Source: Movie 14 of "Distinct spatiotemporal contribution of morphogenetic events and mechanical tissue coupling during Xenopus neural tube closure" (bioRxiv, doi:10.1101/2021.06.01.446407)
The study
The authors use live imaging, single-cell tracking, optogenetics and loss of function in Xenopus laevis embryos to ask what the neural plate and the neighbouring surface ectoderm each contribute to neural tube closure.

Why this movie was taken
It is a culture test of deep surface ectoderm cells outside the embryo. Cells were dissected from neurula embryos (stage 14 in the results, stage 13 in the methods), dissociated, left on fibronectin-coated glass for about 45 min to 1 h, then imaged by confocal microscopy (10x). No knockdown or drug is mentioned. Single panel. The cells express hRFP (histone-RFP), presumably the magenta signal. Small coloured spots are tracking marks coloured by time (blue early, red late); white arrowheads in the last frame are probably displacement arrows, also software overlays. There are 15 frames; the printed clock runs from 0 to 25 min 56 s, so about 111 s per frame if evenly spaced. Scale bar 70 µm.

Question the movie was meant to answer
How do isolated deep surface ectoderm cells behave on fibronectin over this period, in position and in shape?

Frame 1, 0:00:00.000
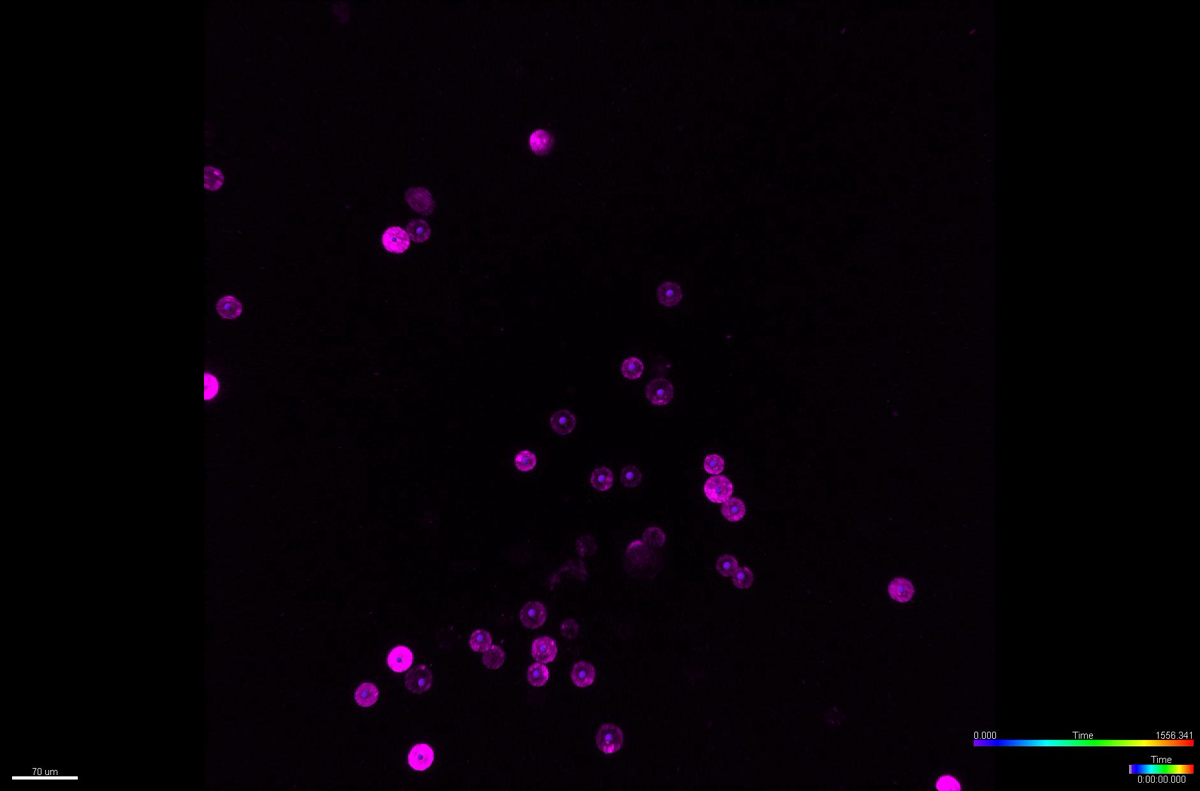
These are deep-layer cells of the surface ectoderm, the future epidermis flanking the neural plate. In *Xenopus* this ectoderm has two layers, and the deep cells lie beneath the superficial epithelium, close to a fibronectin-containing matrix. As the neural tube closes, the surface ectoderm shifts toward the midline. Earlier work proposed that deep cells migrate medially and pull the superficial layer with them [PMC5106510], using integrins to grip fibronectin and actin to push out protrusions; alternatively, neighbouring tissue could carry them. Dissociation removes neighbours and tissue-scale forces, so this culture asks whether single cells can spread, polarize and travel on fibronectin alone.

At the start, after 45 min to 1 h on the substrate, the cells have not visibly spread: nearly all are compact and round, about 26–33 µm across, with no obvious lamellipodium or front–rear axis. Thin protrusions could escape detection at 10x. About half sit alone; the rest touch in pairs or a row of three, either from incomplete dissociation or re-adhesion. The hRFP-assigned signal fills cell bodies and rims rather than marking only nuclei, perhaps from unincorporated histone or yolk autofluorescence; its uneven brightness probably reflects unequal inheritance of injected RNA. Roundness alone does not show whether they are attached or able to move; their displacement will test that.

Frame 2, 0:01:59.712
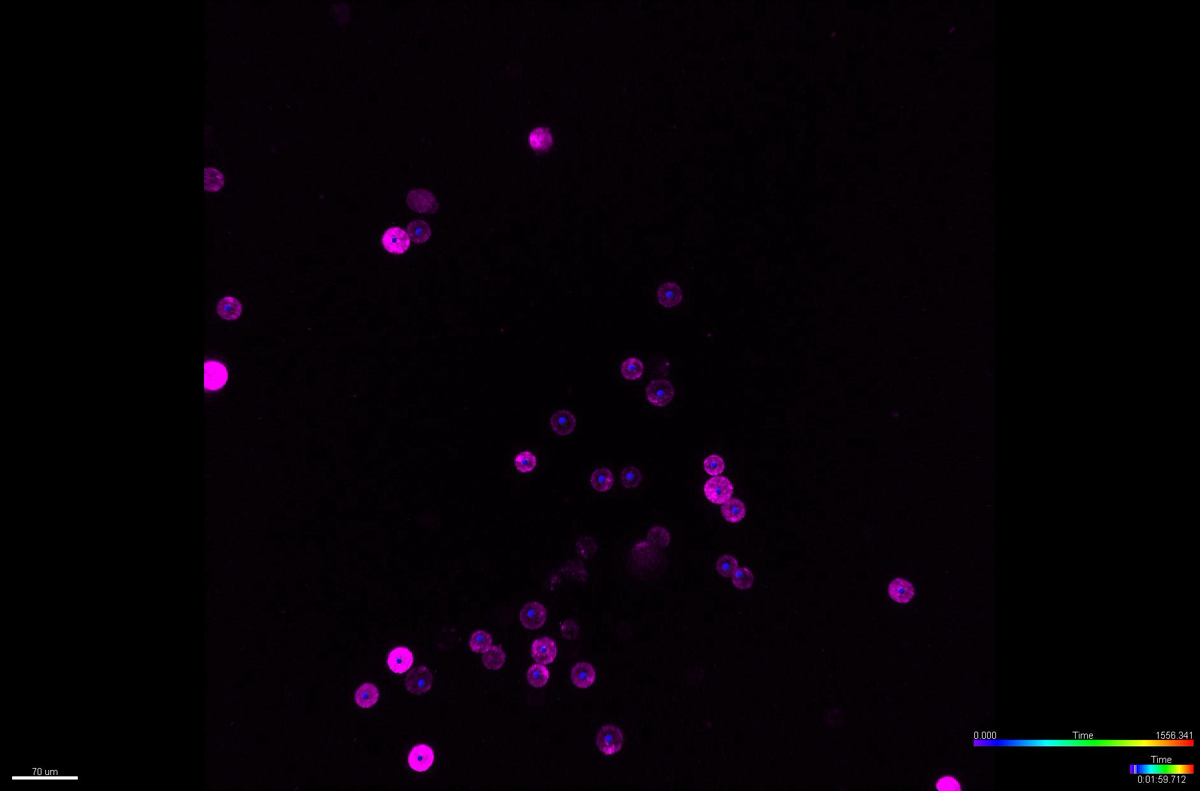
Over these two minutes, most of the deep ectoderm cells neither spread nor travel. They stay round, keep the same neighbours in pairs and in the row of three, and shift together by only about 1 µm, which is stage drift rather than migration. Holding position fits attachment without spreading, but a settled cell in still medium would look the same. Contractile cortical actin probably keeps them round: gastrula-stage *Xenopus* ectoderm cells also stay round on fibronectin, although they adhere to it almost as well as mesoderm cells do [PMC7815211].

A few cells do move. A very bright cell cut off by the field's edge shifts roughly 15 µm, partly inward so that more of it comes into view, and a faint, blurred pair within the main group slides a few micrometres. The bright cell stays round with no visible leading edge, and about 8 µm/min is fast for crawling embryonic cells, so it is probably loosely attached and rolling or pushed by the medium. The blurred pair probably sits above the focal plane, also poorly anchored. Neither case is good evidence for active migration.

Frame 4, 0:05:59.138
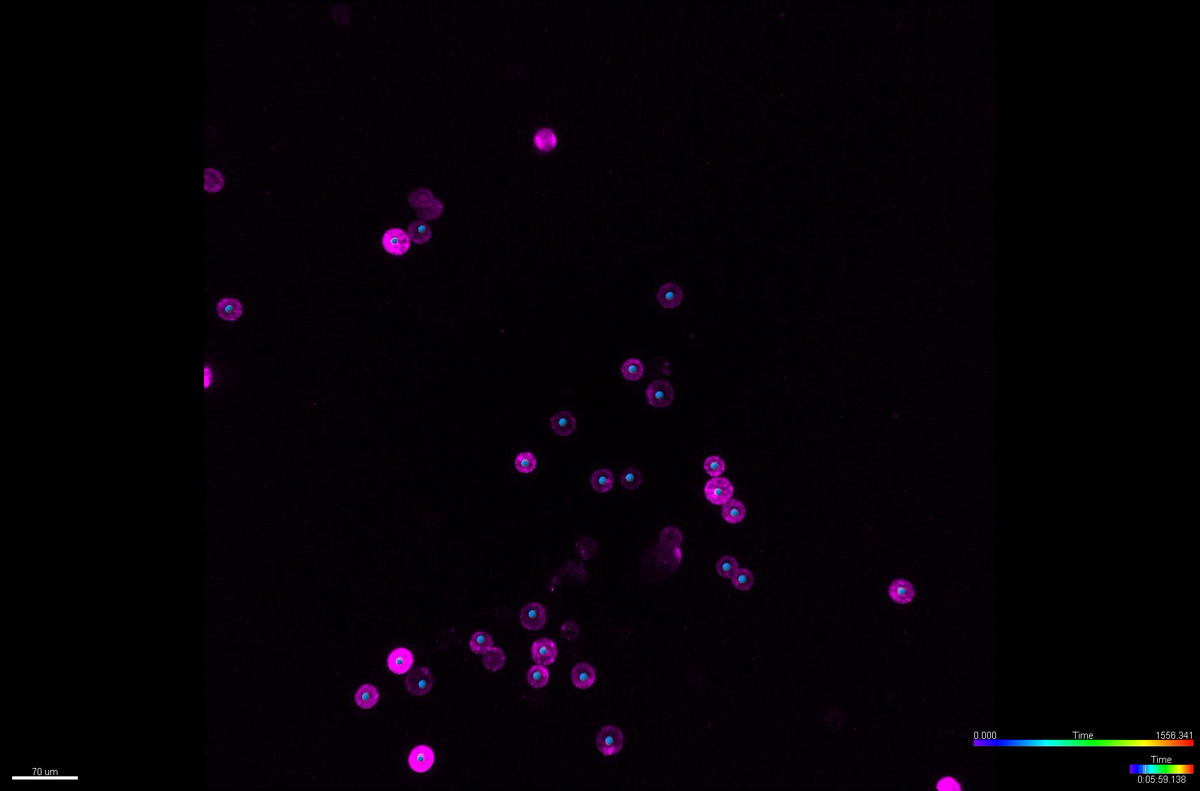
By six minutes the in-focus deep ectoderm cells still show no sign of spreading or polarizing: their outlines remain round, their contacts hold, and net shifts are about 1 µm, within shared drift. In other work, *Xenopus* animal-cap ectoderm cells attach to fibronectin, but spread and migrate after activin treatment [PMC2871791]; untreated gastrula ectoderm cells stay round and nearly immobile because Rho-kinase-driven cortical contractility is high, not because they fail to adhere [PMC7815211]. A similar state here is plausible, though these cells are older and their adhesion is not measured.

The exceptions keep moving. The bright edge cell reverses and slides back outward at about 4 µm/min, slower than before, until only a sliver of it stays in view. The blurred pair in the main group slides some 12–20 µm the other way, nearly all of it in the first two minutes. These opposing paths rule out stage drift and make a single uniform flow unlikely; local currents or rolling still fit. Beside a separate, settled bright doublet, a faint overlapping form opens into two side-by-side, roughly full-sized bodies. It already looked bilobed, so a loosely held pair is probably tipping over, although division cannot be excluded.

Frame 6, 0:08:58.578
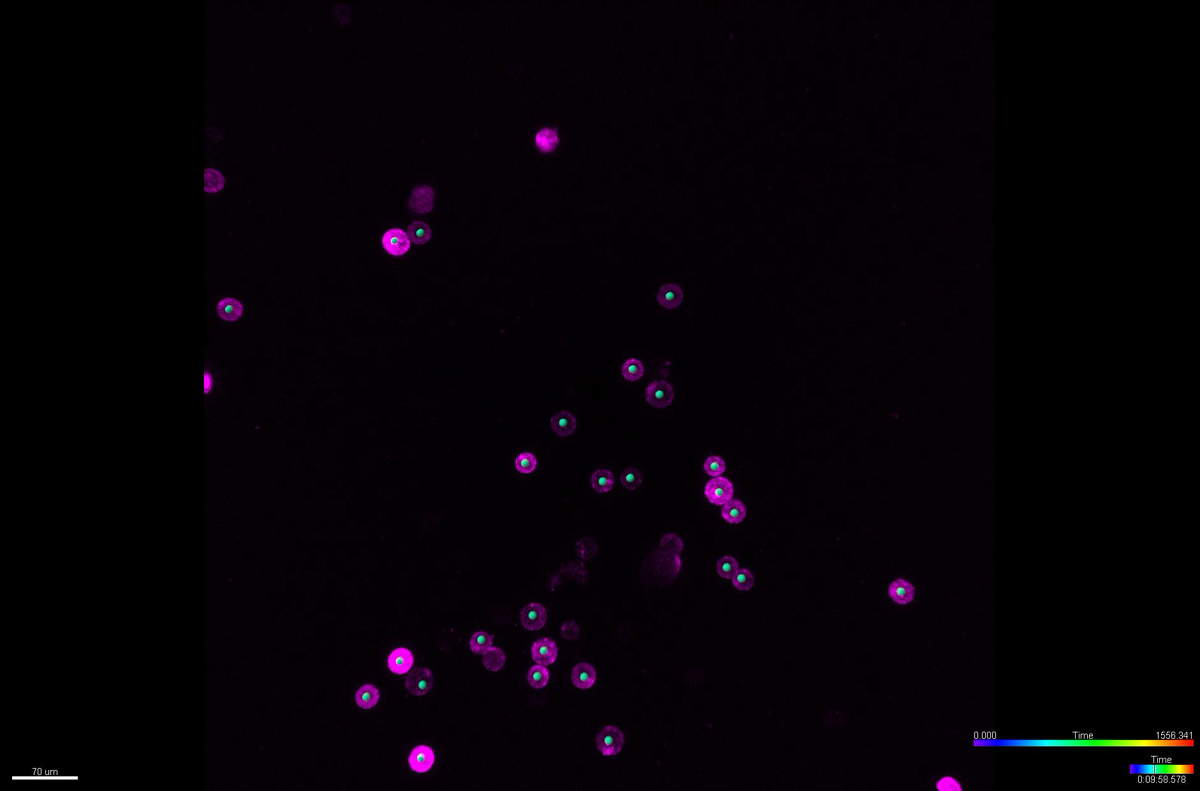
The deep ectoderm cells on the glass still neither spread nor travel. By the printed clock (9:58.578), four more minutes have passed, yet the in-focus singles, pairs and row of three stay round and keep their spacing to within about 1 µm. With nearly ten minutes of imaging added to the settling time, a brief lag before spreading becomes less likely, though later spreading is still possible.

The faint pair beside the bright doublet argues against division. Its two bodies, side by side midway through the interval, come to overlap again as one upright oval; separated daughters would not normally merge again, so a loosely held pair is probably rolling. The tracked cell beside it barely moves. Its mark shifts a few micrometres mainly because it becomes better centred on the cell, so that step is not crawling.

The bright cell at the field's edge slips about 5 µm in the first two minutes and then stops, still cut off by the edge. The blurred pair does not settle: its clearer member backs up about 3 µm, then moves about 7 µm in a new direction. Such changes of heading without a visible leading edge fit a loosely held pair rocking or being pushed better than sustained migration.

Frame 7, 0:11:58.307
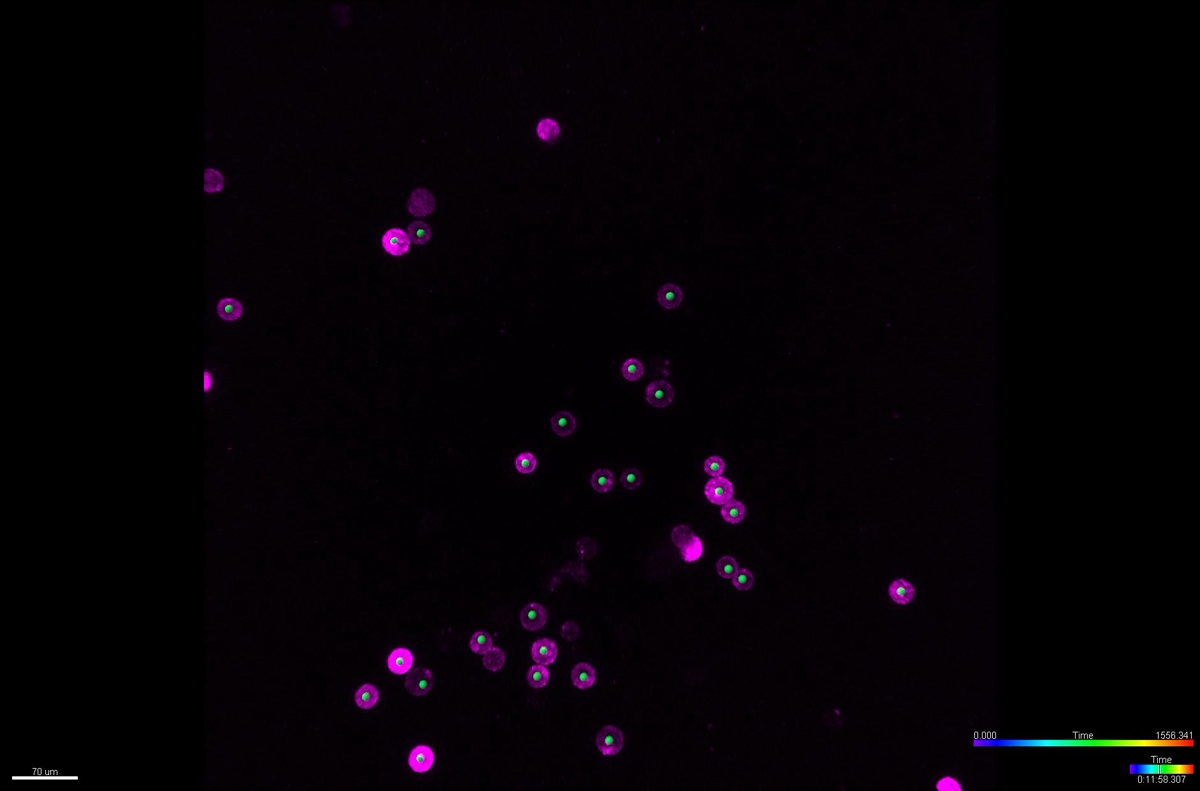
The tracked deep ectoderm cells still neither spread nor crawl. Over these two minutes by the printed clock, the singles, pairs and row of three stay round and hold position to within about 1 µm. Nearly twelve minutes on fibronectin without polarizing fits cells whose cortical tension outweighs any integrin-driven protrusion, though weak attachment alone could look the same.

The blurred pair is clearly loose. One member shifts about 15 µm and its partner swings from below it to one side, becoming sharp and much brighter. That fits a doublet tumbling while one cell enters the focal plane, so the brightening need not mean new hRFP. The pair moves in bouts of changing direction, unlike a persistently crawling cell.

A separate untracked bright cell shifts about 11 µm yet stays round, so it too is probably drifting or rolling. The faint pair beside the tracked doublet now appears as nearly one disc, consistent with one cell lying over the other, while the edge cell stays where it stopped.

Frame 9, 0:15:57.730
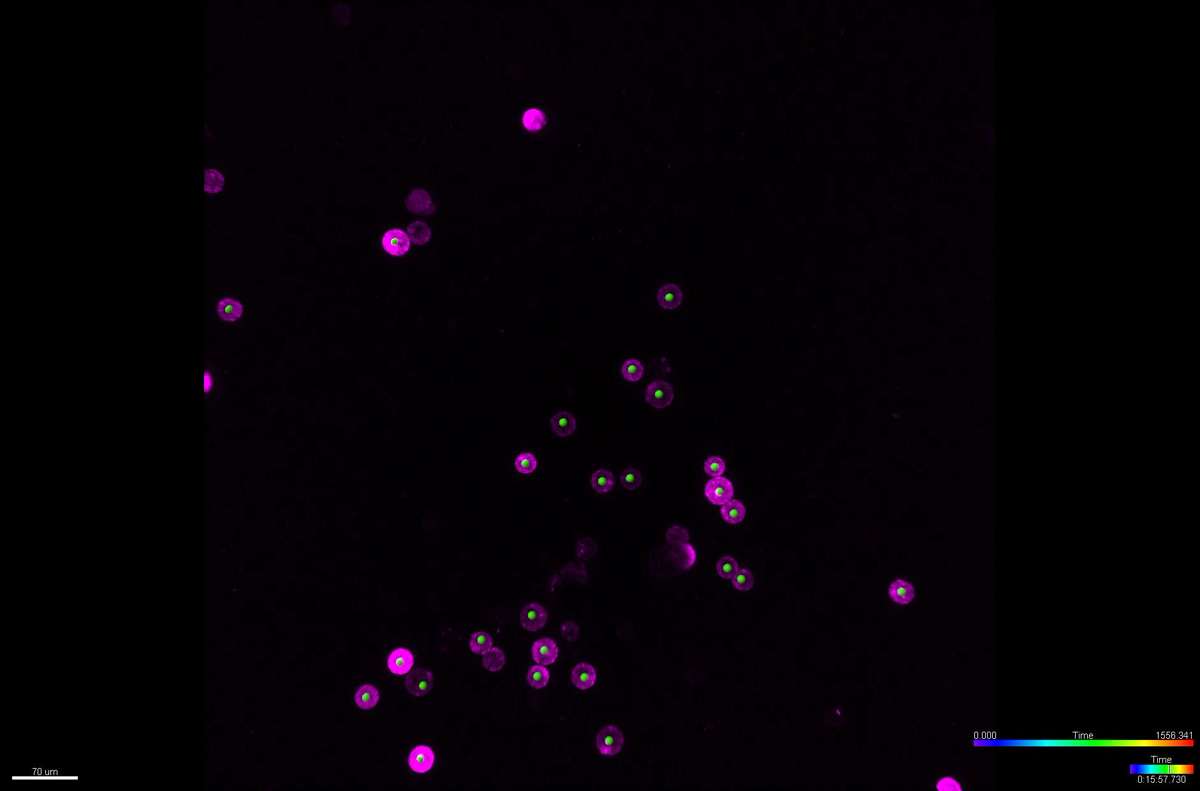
The anchored deep ectoderm cells still neither spread nor polarize on fibronectin. After nearly sixteen minutes they remain round, keep their contacts and shift by no more than about 1–2 µm. Without spreading, there is no sign that integrin-based traction is overcoming cortical tension, though attachment strength remains untested.

The isolated bright cell keeps going, covering about 18 µm in four minutes in two similar-direction steps, the second somewhat shorter. Persistence could suggest migration, but the cell stays round with no visible front and brightens as it goes, so it is more probably rolling or drifting through the focal plane.

In the loose pair, the bright member dims to a smooth crescent without advancing on that side. This fits tilting or leaving focus better than a lamellipodium, and supports the earlier view that its brightening was not new hRFP. The faint pair beside the tracked doublet shows a small bulge again, consistent with renewed tipping. The dim doublet cell loses its tracking mark but is still present, so this is not cell loss.

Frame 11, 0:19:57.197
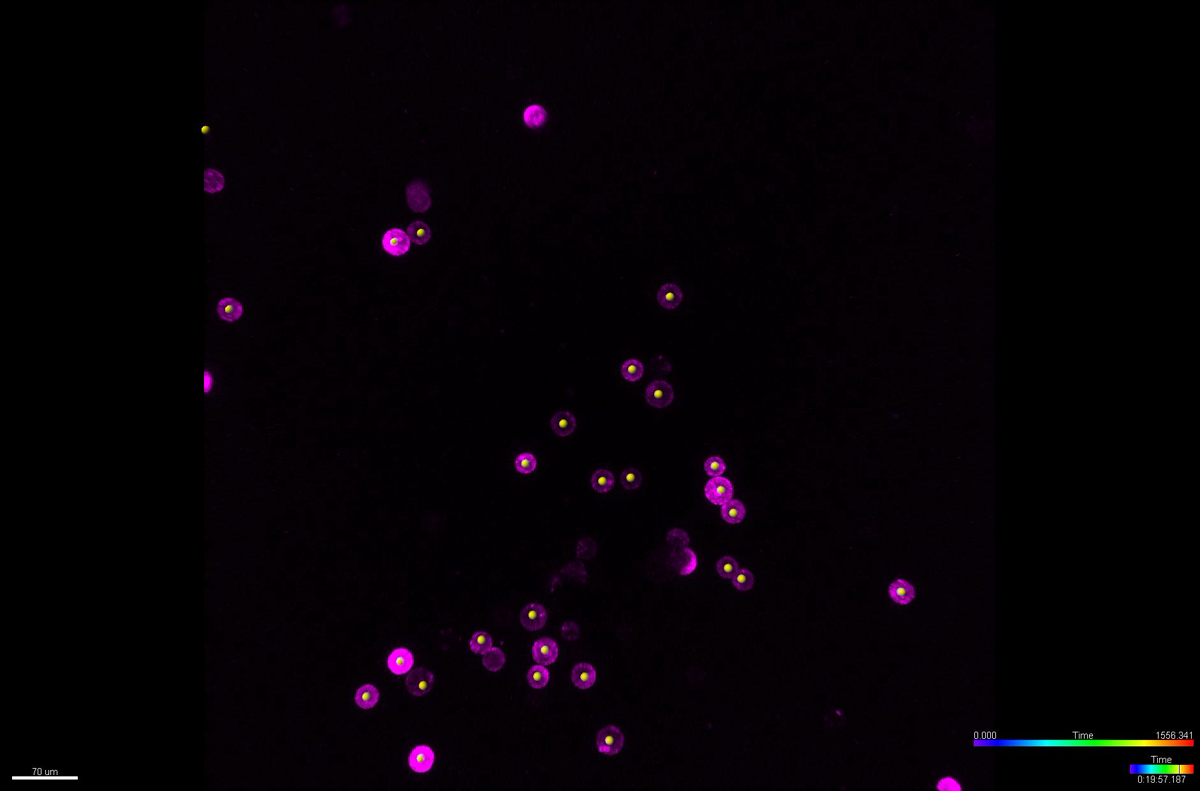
The anchored deep ectoderm cells remain unspread and stationary at almost twenty minutes: singles, pairs and the row of three stay round, keep their contacts and shift by no more than about 1–2 µm. A stable, unpolarized state now looks more likely than slow spreading, although this cannot tell firm attachment from simply resting on the glass.

The isolated bright cell loses its persistence. It moves about 6 µm onward in the first two minutes, then turns and slips about 3–4 µm partly back, still round. This weakens the case for migration that its two earlier similar steps raised; a loose cell wandering without a fixed heading is more likely.

The faint pair shows its side bulge more clearly, then closes again into an upright oval, as it did earlier. Such reversible shape change fits two cells rocking over each other rather than division or protrusion. In the other loose pair, the crescent-shaped cell shifts about 5–7 µm, mostly in the second half, and its partner moves along with it. The crescent does not grow outward into a broad lobe, again arguing against a lamellipodium.

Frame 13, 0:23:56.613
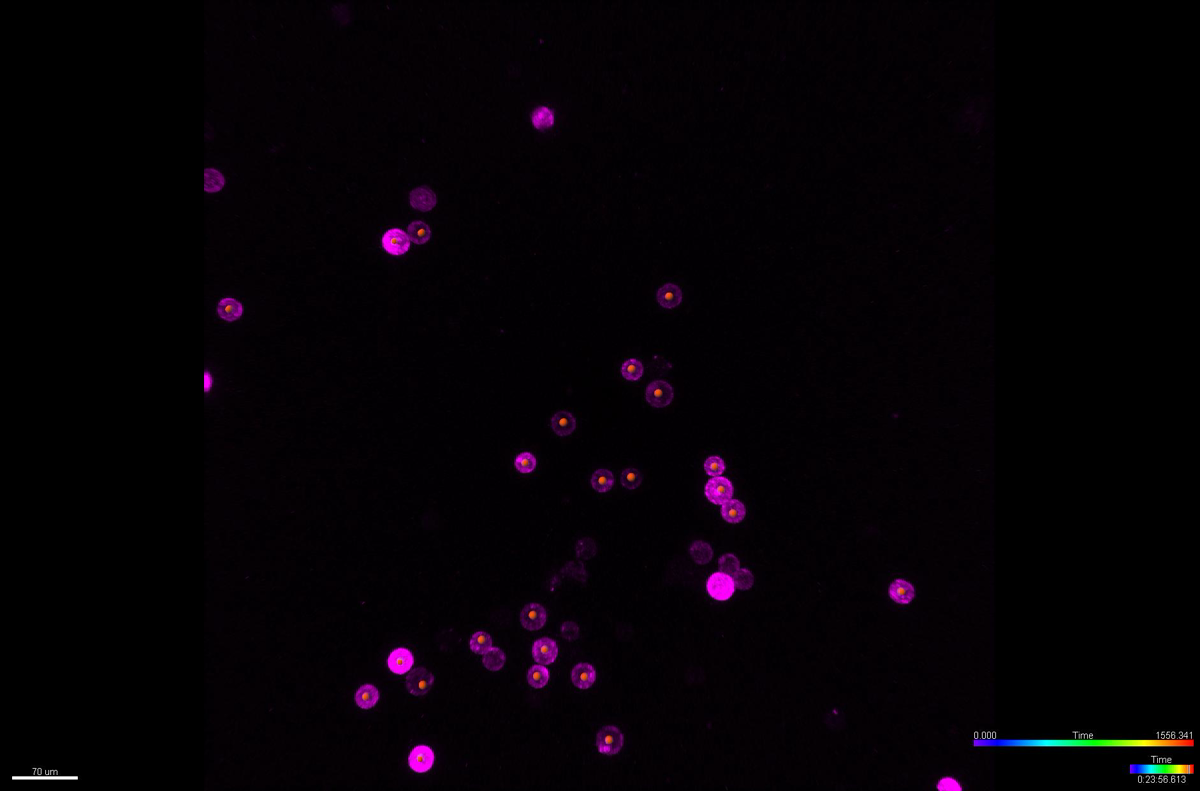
The anchored deep ectoderm cells still hold: after almost 24 minutes the other singles, pairs and row of three remain round, unspread and within about 1–2 µm of their positions.

The loose pair now separates. It barely shifts for two minutes; then the bright cell jumps roughly 45 µm and its partner about 25 µm in nearly the same direction, opening a gap between them. A third, much fainter and strongly out-of-focus body shows where they had been, so the group was probably three cells, two of them perched against one at another depth. The bright cell returns as a full round disc against a previously steady doublet. More than 20 µm/min, without spreading, fits detachment and rolling or flow, not integrin-driven crawling. The shared direction suggests a local push on cells with weak mutual adhesion. The full disc also supports reading the crescent as focus, tilt or partial masking by a neighbour. In the struck doublet, the upper cell shifts about 3–4 µm and the other less than 1 µm. Both tracking marks vanish though both cells remain, so the doublet gives a little under contact but is not dislodged.

The isolated bright cell moves another 9 µm or so, back the way it came and still round, which fits aimless wandering.

